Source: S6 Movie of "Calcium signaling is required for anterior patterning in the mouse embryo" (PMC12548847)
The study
The authors use a genetically encoded calcium reporter to film live, freshly dissected mouse embryos at a series of stages from E0.5 to E5.5, and later test what calcium signaling does at E5.5 using inhibitors.

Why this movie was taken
It is part of the stage series and shows one untreated E3.0 pre-implantation embryo (example embryo 1) from a cross of GCaMP6f and mT/mG mice. GCaMP6f, expressed in all cells, brightens when calcium rises; membrane-tdTomato outlines the cells. Left panel: membrane-tdTomato (white/grey) merged with GCaMP6f. Right panel: GCaMP6f alone, labelled in magenta but apparently shown on a colour scale from blue/purple to orange/yellow, probably dim to bright. Zeiss LSM 880 confocal, apparently a single optical section, one frame every 5 s for 10 min (clock 0 to 595 s). Scale bar 25 µm.

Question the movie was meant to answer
How is the calcium reporter signal distributed within and between the cells of an embryo at this stage, and does it change over ten minutes?

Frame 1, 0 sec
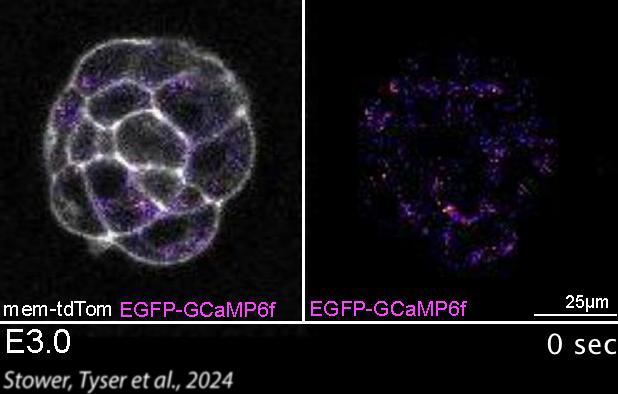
This embryo is at the compacted morula stage, probably just before or at the onset of cavity formation: outer cells stretch over and enclose smaller inner ones, and membrane-tdTomato shows tight contacts with no obvious blastocoel in this plane. In mouse embryos generally, the polarised outer cells become trophectoderm, which seals and pumps fluid to make the cavity, while enclosed cells form the inner cell mass. Each cell keeps cytosolic calcium low by pumping it out or into the endoplasmic reticulum; release from these stores, often through IP3 receptors, or entry across the plasma membrane can raise it briefly, and gap junctions could pass signals to neighbours. GCaMP6f brightens when it binds calcium, so ten minutes of filming tests whether cells flash, alone or together, or stay quiet.

At the start, the reporter is dim and grainy throughout, with no cell uniformly lit, which fits low resting calcium. Signal is patchy within cells, strongest in the cytoplasm of a few, including an outer-edge cell and one beside the small inner cells, while a large enclosed cell is nearly dark. Rounded dark areas are probably nuclei that exclude the reporter. One frame cannot separate calcium differences from uneven reporter level, depth or detector noise.

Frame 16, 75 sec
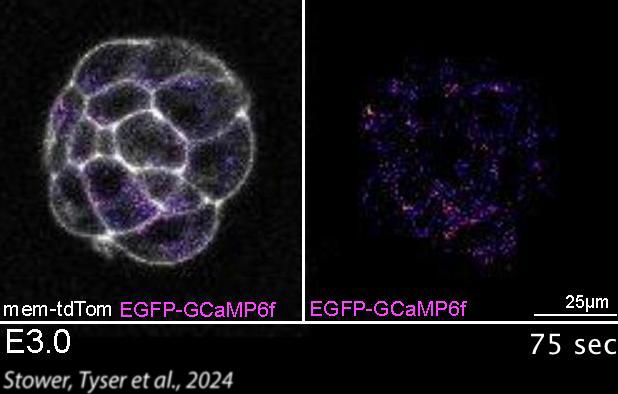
The embryo stays quiet over these 75 seconds: no cell brightens as a whole, and no rise passes from one cell to its neighbours. Cytosolic calcium is probably being held near rest, with pumps balancing any small leak from stores or across the plasma membrane.

Individual bright specks come and go without spreading or building, so they look more like photon noise from a dim reporter than local calcium release. The coarser pattern does persist. GCaMP6f signal keeps returning to the small outer-edge cell, to the cytoplasm of the large lower cell and the small wedge-shaped profile beside the small inner cells, to the lowest outer cell, and to a patch in the upper outer cell beside its contact with the small outer-edge cell. The large enclosed cell stays dim. Noise alone would not favour the same places, so these differences are probably real, but steady differences in reporter level or depth could explain them as well as resting calcium.

Membrane-tdTomato shows the same contacts throughout, with no division or cavity opening in this plane.

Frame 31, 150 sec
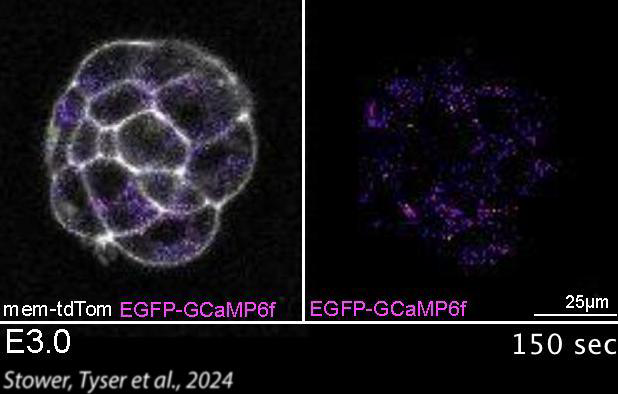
The embryo remains at calcium rest through 150 seconds. No cell lights up as a whole in the frames examined, and no wave crosses the contacts outlined by membrane-tdTomato. The brief clusters of GCaMP6f signal, such as those in the small outer-edge cell and the large lower cell, fade or shift between neighbouring frames without building or spreading, so they don't stand out from the flicker of a dim reporter.

The same cytoplasmic regions stay favoured, now for two and a half minutes. Calcium spikes in many cells last only seconds to tens of seconds, so such persistence fits a steady difference in reporter amount, resting calcium or the cytoplasm in this plane better than repeated signalling. In the large lower cell, signal sits beside a dark area that is probably the nucleus. The enclosed cell may likewise look dim partly because the section crosses its nucleus. Small local releases, or spikes shorter than the 5-second interval, could still be missed.

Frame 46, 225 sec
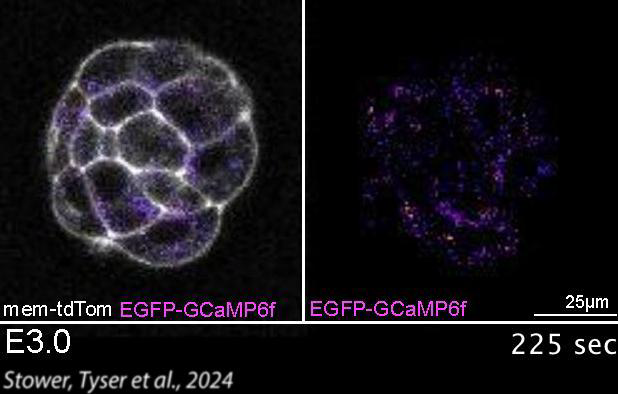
The embryo still shows no calcium transient. No cell brightens as a whole, and the brief GCaMP6f clusters at the outer edge and near inner contacts neither build nor pass to a neighbour. If gap junctions connect these cells, as they do in compacted mouse embryos generally, no calcium wave is visibly using them here.

In the lowest outer cell, signal repeatedly forms a partial rim around a dark centre, which supports cytoplasmic reporter surrounding a nucleus that excludes it. The enclosed cell remains dim.

Membrane-tdTomato shows a second membrane edge in the upper outer layer, above the large upper cell, through this interval. It has come into the section gradually, without a sudden step, while neighbouring contacts and the pale body inside the outer cell at the lower flank stay as they were. A slow tilt or focus drift probably accounts for this better than cells remodelling, so small, slow GCaMP6f changes may reflect different cytoplasm entering the section. No division or cavity is evident.

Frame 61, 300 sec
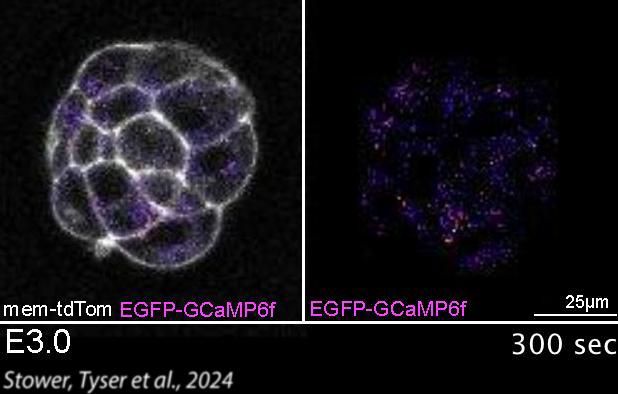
The embryo is still at calcium rest halfway through the recording: no whole cell flashes, and no GCaMP6f rise crosses a cell contact. The strongest cluster at 300 seconds lies in the large lower cell, at the end away from its probable nucleus. The same cytoplasm was favoured at 260, 275 and 290 seconds, so this is a persistent regional difference with flicker on top, not a new transient.

The small outer-edge cell is slowly dimming. Averaged from 200 to 300 seconds, its signal is about a tenth lower than in the first 200 seconds, while the embryo as a whole loses only about 2%. No transient preceded this, so it needn't be calcium recovering after a release; with the section drifting, different cytoplasm in this thin cell is the likelier reason, though a small fall in resting calcium would look the same.

The outer cell on the side opposite the small outer-edge cell keeps a small patch that has stayed in one place since the start. It could be a pocket of cytoplasm, weak autofluorescence or a local calcium difference; its fading at 290 seconds is within the noise.

Membrane-tdTomato shows the small inner cell fluctuating slightly in outline without a lasting change. Neighbour contacts persist, with no division or cavity in this plane.

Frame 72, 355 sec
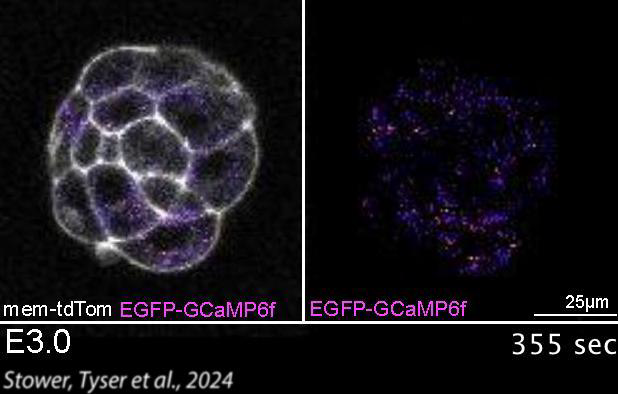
The embryo stays at calcium rest through 355 seconds: no whole cell brightens, and no rise travels between neighbours. The small wedge-shaped profile between the small inner cell and the lowest outer cell peaks at 330 seconds, but it has carried GCaMP6f signal at much the same average level since the start. The peak neither lasts nor spreads, so it is flicker on a steady pocket of reporter-containing cytoplasm. Signal in the lowest outer cell still surrounds its dark centre, as expected around a nucleus that excludes the reporter.

The patch in the outer cell opposite the small outer-edge cell flickers from frame to frame, yet its average holds over this interval. Steady cytoplasm or a weakly autofluorescent body would both fit; a calcium transient would not.

The whole embryo slips about 1.3 µm between 335 and 355 seconds, and the section through it shifts slightly, so small differences in signal before and after this need not be physiological. Membrane-tdTomato shows the small inner cell with much the same profile and the cell contacts holding, with no division or cavity visible.

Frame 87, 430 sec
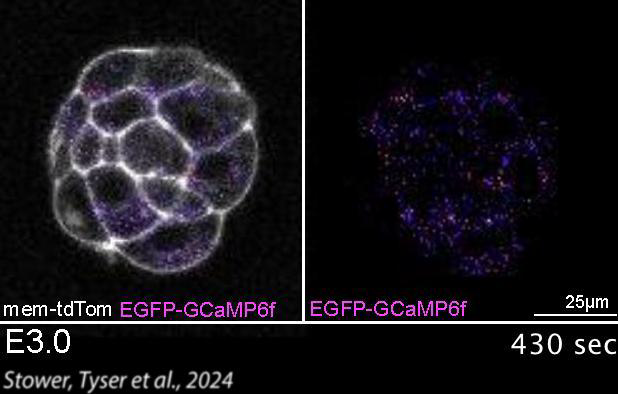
The embryo remains at calcium rest through 430 seconds. No cell flashes as a whole, and no GCaMP6f rise crosses from one cell to the next.

The upper outer cell keeps its patch beside the contact with the small outer-edge cell, in the place it has held since the start, without building or spreading. A release from stores would be expected to rise and then decay, so a stable pocket of reporter-containing cytoplasm is the likelier cause, though a sustained local calcium difference can't be excluded. The small outer-edge cell next to it goes on dimming gradually, after the embryo's slip, which again points to the section moving through a thin cell.

In the outer cell on the opposite side, signal at 390 and 405 seconds and again at 430 flanks a dark centre. The patch noted there earlier is therefore probably part of the cytoplasm around a nucleus. The large lower cell keeps its signal away from its own dark nuclear region.

Membrane-tdTomato shows the small inner cell slightly flatter from about 375 seconds and the wedge back to a fuller profile by 430, probably slight tilt or drift, while the main contacts hold. No division or cavity is evident.

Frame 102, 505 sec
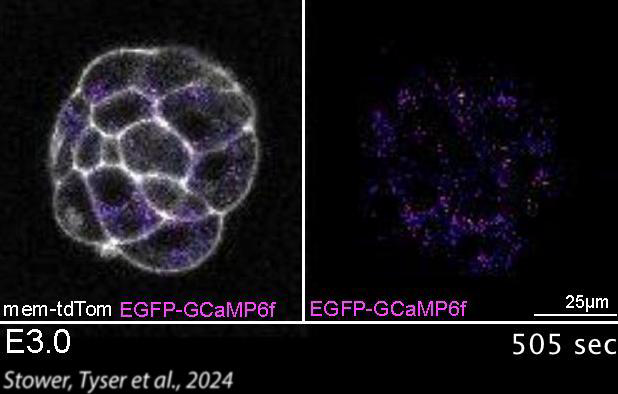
The embryo stays at calcium rest through 505 seconds: no cell brightens throughout, and no GCaMP6f rise moves from one cell to the next. At 470 seconds, signal looks like a band across the large lower cell and the neighbouring wedge, but both have been favoured all along and neither leads the other, so this isn't evidence of calcium passing through gap junctions.

The patch in the upper outer cell near the small outer-edge cell persists. Having lasted since the start, it does not fit a single brief store release; a stable pocket of cytoplasm is likelier, though a sustained local calcium difference remains possible. The edge of the large upper cell that faces the upper outer layer is stronger from about 470 to 490 seconds and then weakens. It doesn't spread, and it only regains the level it had in the first 100 seconds, so flicker or this cytoplasm coming back into the section explains it without a release, though a small local rise can't be ruled out.

In the outer cell opposite the small outer-edge cell, signal again flanks a dark centre, supporting a nucleus there. Membrane-tdTomato shows the main contacts holding, with no division or cavity in this plane.

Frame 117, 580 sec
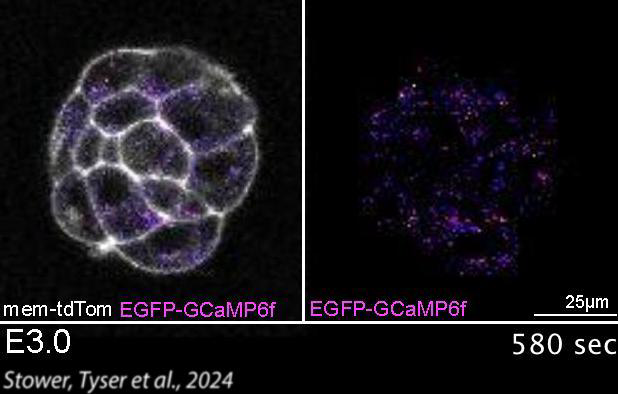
The embryo remains at calcium rest through 580 seconds, almost the end of the recording: no cell flashes as a whole, and no GCaMP6f rise crosses a contact. The large lower cell keeps its signal away from its probable nucleus. The cluster at its border with the lowest outer cell at 580 seconds lies in cytoplasm already favoured at 520 and 555, so it isn't a new release. The lowest outer cell again shows signal mainly along its outer side, around a dark centre.

The patch in the upper outer cell near the small outer-edge cell is still there, now for nearly the whole recording, which further favours a stable cytoplasmic pocket over a transient. The small outer-edge cell has moved the other way: its signal is now about a fifth to a quarter below its early level, against about 6% for the embryo as a whole. The fall is slow and follows no flash, so drift of the section through this thin cell probably causes it, though lower resting calcium is possible. The large enclosed cell stays dim, with its weak signal around a darker centre.

Membrane-tdTomato shows the main contacts holding, without division or a cavity in this plane. Over nearly ten minutes, this section gives steady regional differences, one slow local decline and no convincing calcium signalling; weak, very brief or out-of-plane events could be missed.

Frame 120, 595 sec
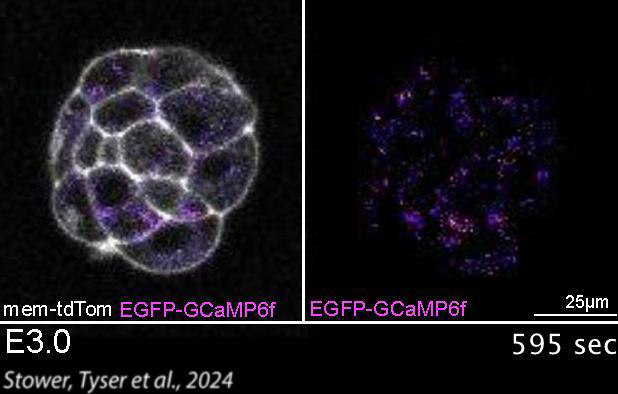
The embryo ends the recording still at calcium rest: no cell brightens as a whole, and no GCaMP6f rise crosses a contact. In the large lower cell, a compact cluster near its border with the outer cell at the lower flank is clearer from 585 to 595 seconds. It stays local and lies in cytoplasm beneath the probable nucleus. A small release from stores can't be ruled out because the movie stops here, but flicker on a favoured region is likelier. The wedge's signal dims at 590 and returns at 595, while the patch in the upper outer cell persists.

Membrane-tdTomato shows the same contacts, with no division or cavity in this plane. Over ten minutes, this embryo shows uneven but largely stable GCaMP6f signal within and between cells, without convincing transients. Calcium is probably held low by steady pumping, though one section sampled every 5 seconds can't show that every cell was silent.

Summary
This compacted E3.0 embryo holds its cells at calcium rest for the whole recording. Outer cells enclose smaller inner ones, and membrane-tdTomato shows tight contacts throughout. In such cells, pumps keep cytosolic calcium low, while release from the endoplasmic reticulum or entry from outside can raise it briefly, and gap junctions could pass signals on. GCaMP6f reports only grainy, uneven signal here, in a pattern that is nearly fixed. From 0 to 595 s it favours the large lower cell and the wedge-shaped profile beside it, the small outer-edge cell, the lowest outer cell, a patch in the upper outer cell, and cytoplasm either side of the nucleus in the outer cell opposite. Dark centres within several cells are probably nuclei that exclude the reporter. The main slow change is in the small outer-edge cell, which dims by about a fifth to a quarter from about 200 s to the end, against about 6% for the embryo. The section drifts meanwhile: an extra membrane edge comes into the upper outer layer gradually, clear by about 150 s, and the embryo slips about 1.3 µm between 335 and 355 s. No cell flashes, no wave crosses a contact, and no division or cavity appears.

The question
The movie answers partly. Within cells, GCaMP6f signal lies in patches of cytoplasm around probable nuclei; the large lower cell shows this well throughout. Between cells it is uneven. The large lower cell and the wedge are strongest on average, at about twice the large enclosed cell, while the outer cell at the lower flank is as dim as the enclosed one. Over ten minutes, specks flicker around this steady map. The larger, brighter cells never rise more than about 13% above their own running level for 15 s, which is within noise, and cells do not fluctuate together. A whole-cell rise of half or more lasting 20 s would usually have stood out, even in dim cells; smaller rises could hide there. In the same study's E5.5 movie (S9), single cells flash many-fold within seconds, while its E2.5 movie (S5) and the second embryo of this series (S7, a blastocyst labelled E3.5 on screen) are as quiet as this one, though imaging settings may differ. The colour-scaled, lossy display prevents ranking of resting calcium. One section every 5 s could miss brief or out-of-plane events, and one embryo cannot represent the stage.

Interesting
1. The large lower cell is the brightest cell and keeps its signal in cytoplasm on one side of its probable nucleus (150, 505, 595 s). The pattern is fairly certain; its cause is not. It could reflect off-centre nuclear placement, organelle crowding, reporter level or a local calcium difference. A nuclear dye, an endoplasmic reticulum marker and a calcium-insensitive reference would separate these.

2. Position does not simply predict brightness. The enclosed cell and its small inner neighbours are dim, but so is the outer cell at the lower flank, while the bright large lower cell reaches the surface in this plane only at a narrow junction, if at all. Inner and outer cells might still differ in resting calcium, but reporter level, depth and nuclear position could all contribute. Ratiometric imaging in full stacks, with CDX2 staining afterwards, would test this across many embryos.

3. The outer cell at the lower flank contains a pale internal body, present from the first frames to the last, rich in membrane-tdTomato and without matching GCaMP6f signal. It could be vesicles or endosomes, possibly linked to surface remodelling or fluid handling, or merely a folded membrane cut by the section. Confidence in what it is remains low; finer stacks with endosomal markers and a fluid-phase dye would help.

